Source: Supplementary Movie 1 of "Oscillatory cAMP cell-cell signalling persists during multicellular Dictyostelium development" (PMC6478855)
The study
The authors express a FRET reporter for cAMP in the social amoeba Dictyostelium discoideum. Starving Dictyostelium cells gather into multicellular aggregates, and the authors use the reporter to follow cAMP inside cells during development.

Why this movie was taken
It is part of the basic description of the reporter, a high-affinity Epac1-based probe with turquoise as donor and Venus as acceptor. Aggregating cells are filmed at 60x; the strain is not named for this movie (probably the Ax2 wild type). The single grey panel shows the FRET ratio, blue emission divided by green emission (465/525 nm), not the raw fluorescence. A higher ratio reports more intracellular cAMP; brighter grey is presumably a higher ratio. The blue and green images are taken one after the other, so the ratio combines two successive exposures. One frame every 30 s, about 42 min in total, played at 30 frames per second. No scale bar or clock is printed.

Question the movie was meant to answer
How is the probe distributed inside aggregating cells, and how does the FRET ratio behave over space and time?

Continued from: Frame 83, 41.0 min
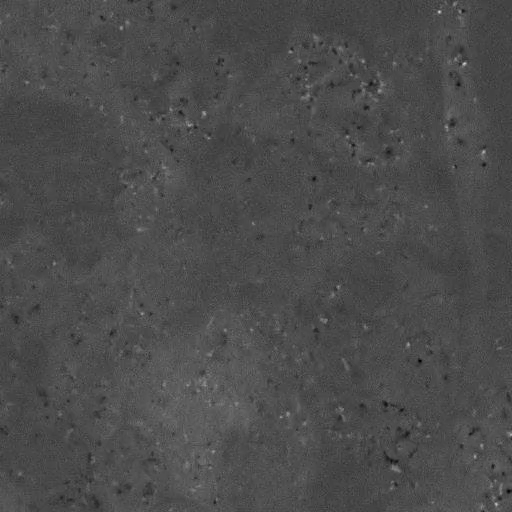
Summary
Starving Dictyostelium cells gather by relaying cAMP: from other work, cAR1 activates ACA, the new cAMP is secreted, and phosphodiesterases clear it, giving waves about every 5.6 min in early aggregation (PMC6345914). The Epac1 probe's ratio rises as intracellular cAMP rises. Here the whole layer of cells pulses. The ratio peaks near 5.5, 11, 16, 21 and, faintly, 26.5 min, with troughs near 2, 7.5, 13, 18 and 23 min. Each of the first four rises starts in the lower field and reaches the upper field about one to two minutes later, so it is a relayed wave. The fall from each peak shrinks from about 21% of the displayed ratio to 13%, 8% and 5%, and after about 30 min no shared pulse can be seen.

Cells move the other way. From the first minutes to the end, speck-rich patches travel mainly toward the bottom, at different speeds. In other work Dictyostelium migrates counter to running waves (PMC6555803), so the wave source, probably a centre or stream, lies beyond the lower edge. Raised-ratio zones late in the movie move slowly with the cells and are not waves.

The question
The movie answers partly. Within cells, the ratio looks smooth between specks (4.0 and 41.0 min, for example), so I see no convincing cAMP hotspots. A ratio cancels probe amount, so it cannot show directly where the probe sits. The specks are the exception: they are probably fast-moving accumulations of the probe, caught at different places by the two exposures.

Over space and time, the ratio oscillates with a period of 5–5.5 min and travels upward through the group, clearly until about 23 min. The ordered delay across the field rules out a simple lamp or bleaching change. Weaker contrasts between cells last for minutes and move with them; these could reflect cAMP or depth.

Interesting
1. The pulses fade while the cells keep migrating. Mainly the troughs become shallower at first, so cells may clear less cAMP before the next signal, or lose synchrony. In the paper's longer movie of the Ax2 parent, pulses continue for hours, so fading is not inevitable. I am confident of the decay, but not of its cause. Tracking single cells would separate weaker pulses from lost synchrony, and a cAMP-insensitive probe would test for bleaching.

2. One small rounded body kept a high ratio until it left by 29.0 min, apart from brief fades probably due to defocus. Its level rose and fell with the group's pulses. It is only about a quarter as wide as the rounded, cell-like outline at 34 min, so it may not be an ordinary whole cell. Its intermittent bright inner spot favours an inclusion, with moderate confidence. Separate donor and acceptor images, unlabelled cells and a viability dye would test this.

3. Specks travelled in clusters and sometimes formed rings or loops (24.5 and 40.5–41.0 min). Dark specks lie beside bright ones more often than chance predicts, as motion between exposures would give, but most have no close partner. I am fairly sure of motion, but not of what carries the probe or what the loops surround. Simultaneous two-channel imaging with endosome, contractile vacuole and membrane markers would help.

